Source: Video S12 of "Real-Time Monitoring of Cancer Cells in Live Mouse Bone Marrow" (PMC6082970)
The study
The authors set up two-photon imaging windows on mouse bone marrow (skull, and a femur graft transplanted under a dorsal chamber) to follow cancer cells in live mice. Alongside this they grow cancer cells in culture with or without other cell types and film them.

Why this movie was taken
It is one of three in vitro live-cell movies of MCF7 human breast cancer cells: alone, with NIH/3T3 mouse fibroblasts, or, here, with mouse bone marrow cells. The MCF7 cells express red fluorescent protein (red). No label is described for the bone marrow cells; for the related coculture assays they were aspirated from C57BL/6 mouse femurs and used at 10 per cancer cell, but the ratio in this movie is not stated. Single panel. The printed clock (hh:mm:ss) runs from 00:00:00 to 35:00:00, so about 12 min per frame if frames are evenly spaced. The caption says 36 h. Scale bar 100 µm.

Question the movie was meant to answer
How do the number, size, shape and position of the red cancer cells change, if at all, over this time in the presence of bone marrow cells?

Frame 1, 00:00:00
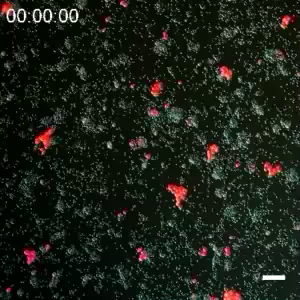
This is a two-species coculture: human MCF7 breast cancer cells, marked by RFP, among unlabelled mouse bone marrow cells. MCF7 cells are epithelial and normally hold together through E-cadherin junctions, growing as compact islands and dividing roughly once every day or more in culture. Fresh marrow is mostly small haematopoietic cells, including myeloid cells, lymphocytes and erythroid precursors, with rare stromal cells and macrophages. They can supply cytokines and growth factors, touch or engulf tumour cells, or compete for nutrients, so the experiment asks whether such company lets the cancer cells multiply, spread, move or die.

At the start, the cancer cells are sparse and already grouped: about ten RFP-bright islands, mostly 50–100 µm across and so probably several cells each, lie among dimmer spots of about 20–30 µm that fit single cells or pairs. Their lumpy, mostly compact outlines suggest cells that adhere to each other and have spread little. The far more numerous grey specks, only several micrometres wide, fit haematopoietic cells, both scattered and gathered into loose clumps, some touching cancer islands. Some larger grey bodies could be marrow aggregates or MCF7 cells with little RFP. One frame cannot show whether these contacts are active or just settling, nor whether the dim cells are weak expressers, out of focus or dying.

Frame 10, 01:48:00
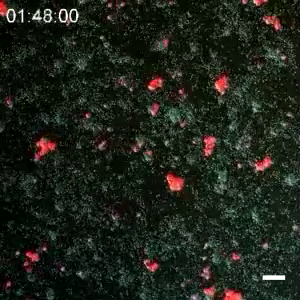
The cancer islands are reorganising as cohesive units rather than growing. The largest central island has drawn in its tail, going from a ragged triangle to a compact block by about 01:12 and holding that form since. Its cells probably extended their E-cadherin contacts and pulled the cluster edge tight through cortical actomyosin, as epithelial aggregates do elsewhere. Other islands bend or turn without breaking up, and several shift by tens of micrometres in different directions, so stage drift alone cannot explain it. Some moved noticeably within the first 24 min, which suggests weakly attached clusters rolling or being nudged as well as crawling.

The marrow cells have spread from discrete clumps into a more even carpet, filling many of the bare gaps. This supports reading many of the larger grey bodies as loose marrow aggregates. Leukocyte crawling, continued settling or both could do this, though video compression blurs single cells. The cancer cells show no clear net gain or loss, as expected for a small fraction of one cell cycle.

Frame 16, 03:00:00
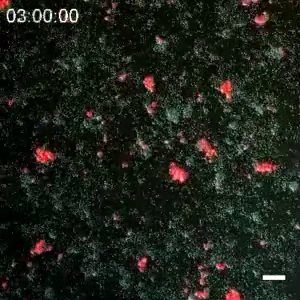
The cancer islands keep moving and remodelling as cohesive groups, with no clear growth. The central island shifted about 45 µm, mostly between 02:00 and 02:24, and its compact block became a lumpier oval, so its earlier tightening was not a final state. Other islands took different paths: one above it turned roughly a quarter-turn by 02:24, the forked island on the left filled in its cleft, and the two-lobed island near the upper right edge became rounder. Tilting or cells stacking upward could also shrink a footprint.

Several larger marrow aggregates stayed nearly in place, which argues against stage drift or bulk flow. Weakly anchored MCF7 cells are probably pulling unevenly on the dish and on each other, perhaps nudged by marrow cells. Some dim RFP spots shifted too: one seems to have gone about 80 µm, fast for MCF7 crawling, so it may be loose or carried by a marrow cell, if it is the same spot throughout. No division, fusion or engulfment is resolved.

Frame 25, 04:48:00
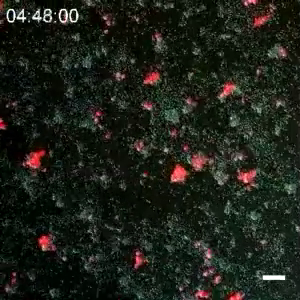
The cancer islands are still travelling and reshaping as cohesive groups, and two are now almost in contact. The central island barely moved, while its neighbour bent, compacted and stretched again as it shifted nearly 70 µm. Much of its sideways approach came after 04:24, leaving a gap of roughly a cell width or less. It now looks dimmer and more diffuse, probably because it flattened, shifted focus or slid under marrow cells, so RFP loss cannot be assumed. The elongated island to their right contracted and moved about 90 µm toward them, mostly between 03:36 and 04:24.

The two upper islands mainly turned, and the large marrow aggregates between these groups held position, so local traction or jostling remains likelier than flow. Convergence could be chance or attraction; if they touch, E-cadherin could join them. The bright island newly visible at the left edge moved in from outside, so it is not growth. No division is resolved.

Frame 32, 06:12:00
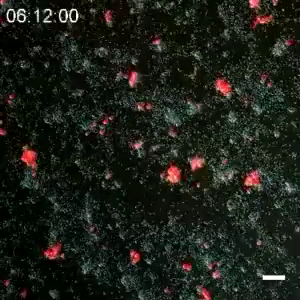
The cancer islands keep roaming separately, and the convergence seen earlier has stalled: the central island and its close neighbour stayed apart, while the island to their right backed off by roughly 30 µm. Chance encounters now look likelier than attraction. The neighbour also became bright and compact by 05:36, then diffuse again, which supports a change in height, focus or overlap rather than RFP loss.

The upper island moved about 85 µm toward a dim RFP-positive group, slowly until 05:36 and fastest after 05:48, while turning upright and narrowing. The large marrow aggregate nearby stayed put. Such bursts fit weak anchorage, perhaps an adhesion letting go, with tilting shrinking the footprint.

One dim RFP spot lengthened by 05:36 and had two lobes by 06:00. A division is possible, but a turning pair or a newly joined cell would look alike, and the sharper picture from 06:00 may help resolve them. Net growth is still not evident.

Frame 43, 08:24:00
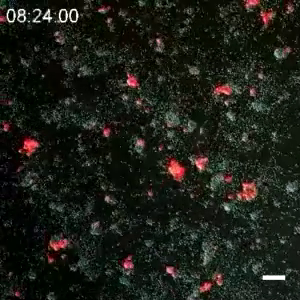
The cancer cells are now loosening and regathering within their islands, so cohesion is holding but the packing is fluid. The rightmost large island opened from a compact mass into a lobed chain trailing toward the lower left by 07:36–08:00, then drew much of it back, leaving a ring-like body and a small satellite. The lower-left island stretched upright, then shortened, with a lobe now nearly separate. Cells probably slide on flexible E-cadherin contacts while cortical tension pulls them together again, though a cluster tipping over could look similar.

Aggregation may also be starting. Several scattered dim RFP spots left of centre gathered into one compact body by about 08:00, and two lower islands roughly halved their spacing to near contact. The central island and its neighbour still remain apart, so general attraction is unsupported.

The marrow carpet looks patchier, with darker gaps between clumps, perhaps as haematopoietic cells re-aggregate, though compression and focus limit this. Rearrangement explains these changes without growth, and no division is resolved.

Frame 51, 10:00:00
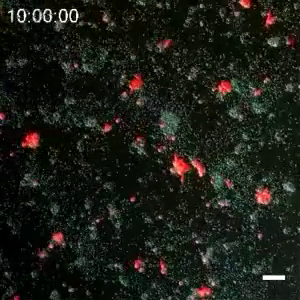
The MCF7 cells are gathering into fewer, tighter islands, which strengthens the case for aggregation. The two lower islands that were nearly in contact now form a single body, having closed up by about 09:48. Another pair nearby narrowed its spacing from roughly 195 to 110 µm. E-cadherin contacts probably hold cells that meet, while cortical tension rounds the group. The rightmost island fits this: its ring-like body became lobed, stretched upright around 09:00, then compacted as it moved about 70 µm.

The central island instead put out an upward point and, by 09:48, a downward tail, perhaps protrusions gripping the dish. Its neighbour narrowed and tilted to near contact, reversing the earlier stall, although attachment is not shown.

Marrow cells also coalesced: neighbouring clumps above the centre became one large aggregate by about 09:00, with a dim RFP spot at its edge. Contact or uptake of cancer material are both possible. Brighter, larger-looking islands may reflect stacking or joining, and no division is resolved.

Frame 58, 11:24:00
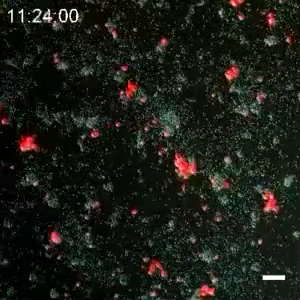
The MCF7 cells are now merging island by island, so islands get bigger and fewer without needing division. The central island and its neighbour were almost touching by 10:24 and formed one notched body by 10:48. The notch then filled until they made a single compact mass by 11:24, with the downward tail still there. Their cells probably zipped up E-cadherin contacts across the bridge, after which cortical tension drew the outline in, as in other fusing epithelial aggregates. The lower pair, about 110 µm apart at 10:00, also closed and became an inverted V by 11:00, not yet rounded. Two mergers show that contact is retained, but not that the islands attract each other from a distance.

Cohesion has limits: the rightmost island opened into a lobed, stretched shape, and the upper-left island extended upward before an RFP-positive spot lay separately above it, perhaps a shed cell. The upper-right island shifted about 70 µm, fastest around 10:48–11:00. No division is resolved.

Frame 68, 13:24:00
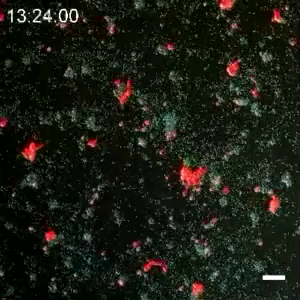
The cancer islands are now reshaping around marrow clumps, while the central merger holds. The upper-left island opened from a compact body into a curve by about 12:48, then a V around a grey marrow clump. The RFP-positive spot I called a possible shed cell came down with that clump and touched the top of the island around 12:48–13:12. By 13:24 that RFP contact had faded, so the spot forms the V's other arm mainly because the clump lies between them, and it has not clearly rejoined. The cancer cells may be spreading along adherent marrow cells, or the clump may have pushed in; a surrounded clump is not evidence of engulfment.

The central island moved about 50 µm toward its tail, which shortened or was drawn in, leaving small RFP-positive spots beneath. It is notched again, with marrow-like material in the notch since about 12:24, so its compact shape was not final. The lower pair's inverted V became a thin arch about 100 µm wide instead of rounding up: contacts hold, but tension has not closed it. The left island put out pointed arms, suggesting better grip on the dish, while the rightmost compacted, then lengthened. No division is resolved.

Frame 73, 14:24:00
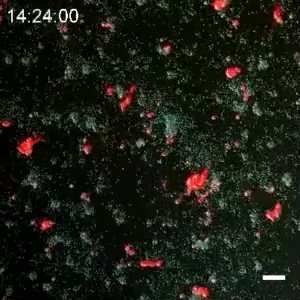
The cancer islands keep changing shape, mostly without coming apart, which suggests that many contacts hold while grip on the dish stays weak. The lower arch swung up and shortened by 13:48, then straightened into a rod roughly 100 µm long. Its cells probably stayed linked while one end lost its grip, although a ring-like cluster turning edge-on could look similar.

The central island lost its upper-left lobe and became a slanted mass with one arm, as marrow-like material left the notch by about 14:00. An RFP-positive spot travelled roughly 110 µm from the right to just beneath the island, probably a loose or carried cancer cell on its way to joining.

The spot that had briefly touched the upper-left island moved outward after 13:48, leaving a clear gap with the marrow clump between, so that contact did not mature. The bottom island now curves over a grey clump, a second hint that cancer cells mould around marrow. The left island drew its points into one arm, so its grip is changeable. No division is resolved.

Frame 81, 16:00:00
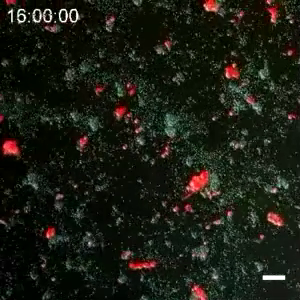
Cancer-cell cohesion now gives way in one island while others compact. The upper-left V stretched between its bottom and its remaining arm, thinned sharply by 14:36 and had parted by about 15:12. The bottom rounded up and the arm tip stayed beside the marrow clump, leaving a gap of roughly 50 µm. Cortical tension probably pulled the lower cells together faster than the E-cadherin contacts could hold, perhaps with the tip anchored to the marrow cells.

The left island drew in its arm by about 15:00 and became a compact block about 70 µm farther outward, as expected if it lost its forward grip. The lower rod briefly met a smaller RFP-positive body around 15:24, but no lasting merger is clear.

Below the left-centre spot, a dim RFP-positive group broke into small bodies by 15:00, one of which moved away. Loose cells separating, apoptotic fragments or marrow-carried debris all fit. The spots under the central island have not clearly joined it, and no division is resolved.

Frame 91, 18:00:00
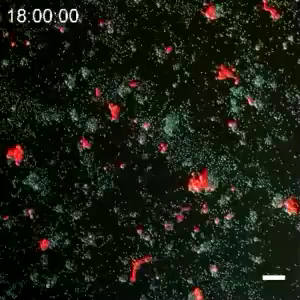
The cancer islands are opening back up: they put out lobes and shed material, so the trend toward fewer, tighter islands has stalled. The central island's tail pinched off by 16:24 and drifted down among the RFP-positive spots beneath it by 17:00, so these spots may come partly from the island rather than all being on their way to joining it. The tail may have stayed stuck to the dish while cortical tension rounded the main mass, which then became notched by 18:00.

The lower rod stayed linked but bent into a hook by 17:24 and then an angled shape, as expected if its cells pivot on flexible contacts. The upper-right island grew an arm, clear by 18:00, probably from better grip.

The rightmost island moved outward by 16:24, then turned and rounded up beside a marrow clump by 17:24. That clump had shifted nearly 90 µm toward it by 18:00, so mutual traction or chance are both possible.

The marrow population is thinning: about a quarter fewer separate cells and specks can be counted at 18:00 than at 06:00, and the area they cover has fallen by a similar share. Clumping alone would hide single cells, but death, lysis or lifting off the dish would fit as well. No division is resolved.

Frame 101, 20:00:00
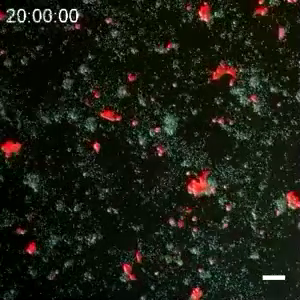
The cancer islands are now splitting more than merging, so there are more RFP-positive pieces without any resolved division. The lower angled rod thinned at its bend and by 20:00 had parted into a compact lower group and a smaller upper one, so its cells' contacts eventually gave way. The elongated island near the top right corner also broke into separate bodies from about 18:36. Cortical tension probably rounds each end while the thin bridge between them fails.

Splitting can reverse: the left island stretched downward by 18:36 and detached a piece by 19:00, which was no longer separate at 20:00, probably reabsorbed.

The upper-right island bent into a deep arch, mostly after 18:36, around almost bare dish. Arching therefore need not require a marrow clump, which weakens my moulding idea. The lower-left island moved about 60 µm away from its neighbouring marrow clump, which barely shifted, so that contact was not lasting.

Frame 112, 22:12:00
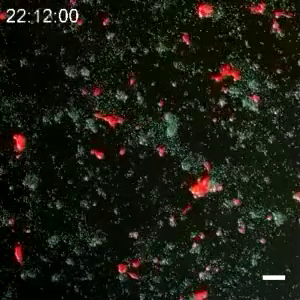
The cancer islands are testing and losing grip on the dish, with brief outgrowths and no clear growth. The upper-right island's arch became a many-armed star by 20:48–21:12, then an arch again by 21:48. The central island kept its upper arm throughout: the arm narrowed from a broad lobe to a stalk by 21:12, then stretched outward by a further 20–25 µm, leaving a bulb on a thinning neck by 22:12. Its tip probably gripped the dish or nearby marrow cells while cortical tension drew the main mass away from it, although clusters tipping could add to such changes. The lower-left island stretched from a compact body into an upright rod nearly 100 µm long while moving about 60 µm outward, and the left-centre island grew a point, both suggesting better traction.

Splitting continues: the lower rod's remains are now three bodies, one spindle-like, through further contact failure rather than any visible division.

The rightmost island has mostly left the field, so its lost area is not death. Its marrow clump moved elsewhere, weakening the mutual-traction idea. Near the top, an RFP-positive body also moved about 80 µm away from its marrow clump, so such contacts are often temporary.

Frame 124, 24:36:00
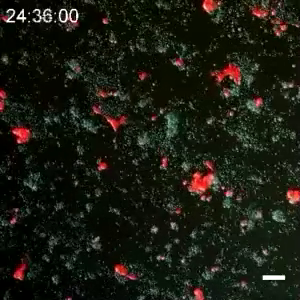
The cancer cells are rejoining as well as separating, so the fragmentation seen earlier is at least partly reversible. The central island shows this best: the bulb at the end of its upper arm lost its visible link from about 22:36 to 23:48 while the main mass compacted, then the link returned by 24:00 and thickened into an arm again by 24:36. The neck may have broken and re-formed, or thinned below what the RFP can show. Two of the three bodies left by the lower rod joined by about 22:36, leaving a larger mass beside the spindle-like one. RFP-positive pieces probably keep enough E-cadherin to re-adhere. A dim spot about 100 µm from the small island below the left-centre one drew closer by 23:00 and was gone by 23:24; joining is possible, but so is loss of focus or RFP.

The left-centre island became three-armed, and its long arm thinned to a strand ending at an RFP-positive body by 24:36, probably an anchored tip or a newly contacted cell. The upper-right island again went from star to arch, fitting repeated protrusion and retraction. The lower-left island moved about 80 µm and became stockier.

The rightmost island returned and bodies entered at the left edge, so added RFP area is partly migration. No division is resolved.

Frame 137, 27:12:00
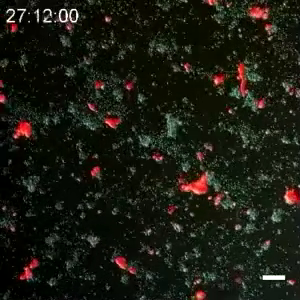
The cancer islands are pulling apart at their arms again, and the failure is best seen in the upper-right island. Its arch splayed into two arms by about 26:00. Between 26:24 and 26:48 the bridge parted, leaving an upright rod nearly 150 µm long and a smaller body that rounded up by 27:12. Opposing traction probably overloaded the E-cadherin contacts there, and cortical tension then rounded the freed piece while the rod stayed stretched, its lower end beside marrow cells.

The central island shed its upper lobe by 25:24. That lobe moved away, and the main mass drew into a triangle with an arm on the opposite side. The left-centre island's strand also broke, leaving its end body separate, so any contact there did not become a merger.

Near the upper-right corner, scattered RFP-positive bodies instead gathered into a compact mass by about 26:00, so joining continues too. Fragmentation explains the extra pieces; no division is resolved.

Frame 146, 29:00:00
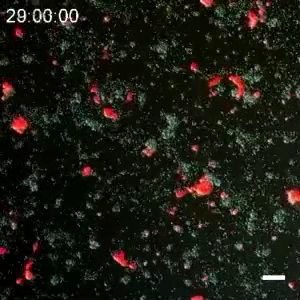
The cancer islands are stretching into chains whose links thin and then fail, while separated pieces keep reaching for contact. The lower-left island drew out into an upright strand about 170 µm long by 28:24, then lost its upper end, which sat apart by 29:00. Ends pulling in different directions probably strained the E-cadherin contacts between them. The central island may be at an earlier stage: since 28:00 its main mass has rounded up while its arm has become a bead on a thin, still intact bridge.

In the upper-right pair, the rod bent over and the rounded body lengthened toward it until their tips met at about 28:12, forming one continuous arch through 28:24. The join thinned by 28:36 and was gone by about 28:48, and the smaller body trailed a fragment. Contact therefore lasted less than an hour and did not hold, unlike the earlier mergers. Near the left-centre island, two RFP-positive bodies roughly halved their spacing without clearly fusing.

Another island came in at the left edge. Division is still unresolved.

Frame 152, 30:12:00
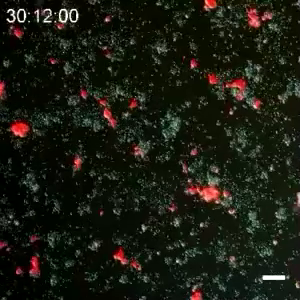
The cancer islands keep exchanging pieces, and the central island's link has held rather than failed. Its bead stayed attached while the main mass drew in its upper point after 29:48 and flattened into a horizontal oval. The bead now sits closer, and a small RFP-positive body lies against the opposite side. Cortical tension probably shortened the bridge before its E-cadherin contacts gave way, so thinning is not a reliable sign of imminent separation.

The upper-right rod pushed an arm toward its smaller partner and bent over a marrow clump, narrowing the gap by 29:36. The partner then rounded up and the gap reopened, a second approach without lasting fusion. Of the two bodies that had drawn together near the left-centre island, one moved away while the other lined up against the island's end, a possible rejoining.

The lower-left strand shortened into a rod and left another piece apart; the lower rod's larger remnant has nearly or fully lost its tail, whose link faded between 29:48 and 30:12. These rearrangements add pieces without evident growth, and no division is resolved.

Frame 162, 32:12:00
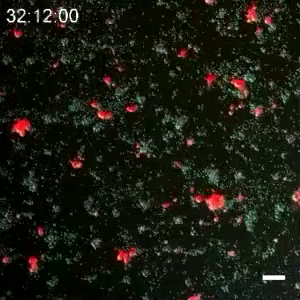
The cancer islands are swapping partners rather than growing. The piece that lined up with the left-centre island did not rejoin: it moved off about 100 µm while a different RFP-positive body came alongside by 31:36, and the island's chain shortened into an oval. In contrast, the lower rod's remnant and its separated tail drew together and formed one notched mass by 32:12, so that break was reversible. Probably only some contacts last long enough for E-cadherin junctions to mature.

The central island's bridge stretched around 31:12, then shortened, keeping the bead close, whereas the small body on the opposite side moved away. The upper-right rod withdrew its arm and pointed downward.

Below that rod, a dim RFP-positive body became several small ones. Apoptosis is possible, but loose cells separating or shed fragments would look similar; the RFP alone cannot show death. The missing islands at the top and left edges probably left the field. No division is resolved.

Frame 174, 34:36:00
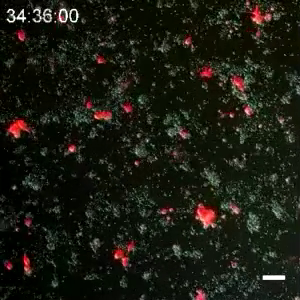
The cancer islands are still joining and splitting, and the central island has now taken in its bead. The bridge thickened by 32:36, the pair became a triangle by 33:00 and then a compact mass by 34:36. This supports the view that tension can shorten a link whose E-cadherin contacts hold. The island also moved about 75 µm while the marrow clump above it barely shifted. Beside it, two dim RFP-positive bodies approached, parted, then met as one elongated body from about 34:12.

The rejoining of the lower rod's remnant was not lasting: it opened into three bodies or lobes, only weakly linked. The left-centre island's companion touched it around 33:00–33:24, then withdrew, another contact too brief to mature. The lower-left rod thinned into a spindle and the left island put out an arm, probably through renewed traction.

After more than 34 h, cancer-cell position and shape have changed far more than evident total mass. Stacking and edge traffic could hide modest growth or loss, and no division is resolved.

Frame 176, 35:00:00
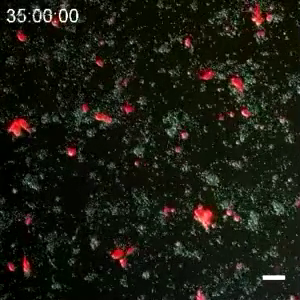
The cancer cells end the movie as they have behaved throughout, making and losing contacts faster than they show any growth. Beside the central island, the body formed by two approaching RFP-positive bodies is two-lobed again by 35:00, its rounded halves barely touching if at all. Because two bodies were seen coming together there, weak adhesion is likelier than division. The central island stayed merged but became notched. The three lobes of the lower rod's remnant still meet at a common point while the main one flattened, so my suggestion that they might be barely linked now looks less likely.

Protrusion and tension still alternate: the left island opened into a two-armed wedge, while one of the upper-right pair smoothed into an oval by 34:48.

Over 35 h, the cancer cells changed position, shape and grouping strongly, but the area they cover rose only by about a quarter, part of it through islands crossing the edges. In the same study's film of MCF7 cells alone, the cells flattened within the first hours and covered about five times their starting area by 26 h. The islands here therefore stayed small and compact for far longer. Marrow cells could be the reason, but this culture also began with about five times less cancer-cell cover, so the comparison is suggestive rather than proof.

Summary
MCF7 cells hold together as small epithelial islands, probably through E-cadherin contacts, while protrusion, grip on the dish and cortical tension pull them in different directions. Over 35 h this balance produced constant regrouping instead of a spreading sheet.

Until about 08:00 the RFP-positive islands roamed, turned and reshaped. Merging then dominated: two lower islands joined by about 09:48, and the central island fused with its neighbour between 10:24 and 11:24. From about 14:30 cohesion often failed. The upper-left V parted by about 15:12, the lower rod by 20:00 and the upper-right arch by about 26:48. Around the same time the larger islands slowed, from typically 6–8 µm to 4–5 µm per 12 min, and their outlines became more irregular, most so at 27–30 h; this fits growing grip on the dish. Some pieces rejoined, and the central island took in its bead by 34:36, so splitting and joining continued to the end.

The unlabelled marrow cells spread from clumps into a carpet within about an hour, then thinned: about a third fewer separate cells and specks were visible at 30:00 than at 06:00. Clumping, death and detachment could all contribute. Cancer islands touched, curved around and left marrow clumps, with no lasting partnership clear. Division, engulfment and death were not resolved.

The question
Position and shape changed strongly: the central and left islands ended roughly 160 and 130 µm from where they began, and compact bodies became arches, rods and lobed masses (00:00, 16:00, 27:12, 35:00).

Number and size changed little. About 28–30 RFP-positive bodies are present at 00:00 and 35:00, and the largest is about 120 µm long at both ends. RFP-covered area dipped early, rose to a peak near 29–30 h and ended about a quarter above its start; away from the field edges the gain was only about a tenth. These are bodies, not cells, so stacking, focus and edge traffic could hide growth or loss.

The companion movies make this limited change notable. RFP cover grew about fivefold by 26 h in MCF7 cells alone and about threefold with NIH/3T3 cells, but only about 1.3-fold here. A restraint on spreading or growth by marrow cells would fit. The marrow culture began with about five times less cancer-cell cover and there is one film of each, so seeding density or culture differences are not excluded.

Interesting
1. Alone, MCF7 cells flatten within 2–3 h; here they stay in compact, loosely held islands. Marrow is rich in neutrophil-lineage cells, and in other work neutrophil cathepsin G weakened MCF7 attachment, increased their movement and drove E-cadherin-dependent clustering within hours [PMC3996324]. MCF7 cells cultured for two weeks with several kinds of live haematopoietic cells also rounded up and detached, though with reduced E-cadherin [PMC9688235]. The contrast is clear, the cause a guess. A cathepsin G inhibitor, neutrophil-depleted marrow, and MCF7 cells alone at this low density would test it.

2. Two large marrow aggregates, one above the central island and one below the left island, stay within about 65 µm of their starting places for 35 h while cancer islands travel, though the upper one loosens after about 30 h. Adherent stromal cells or macrophages may anchor them. I am fairly sure of the persistence, but not of the cell types. Staining for F4/80, CD45 and stromal markers afterward, or filming labelled marrow, would tell.

3. Many contacts form and fail within an hour: the upper-right pair made one arch at 28:12–28:24 and was apart by about 28:48, whereas the central merger lasted. Contacts may need time to mature before traction pulls on them. The timing is clear, the cause a guess. Tagged E-cadherin, with E-cadherin-blocking antibody or blebbistatin in parallel, would test it.

4. Dim RFP-positive bodies broke into smaller ones (about 15:00 and 32:00), and some RFP lay beside marrow clumps. Apoptosis with uptake by phagocytes is possible, but separating cells or shed fragments are equally plausible; confidence is low. A live caspase reporter, labelled macrophages and confocal sections could distinguish these.

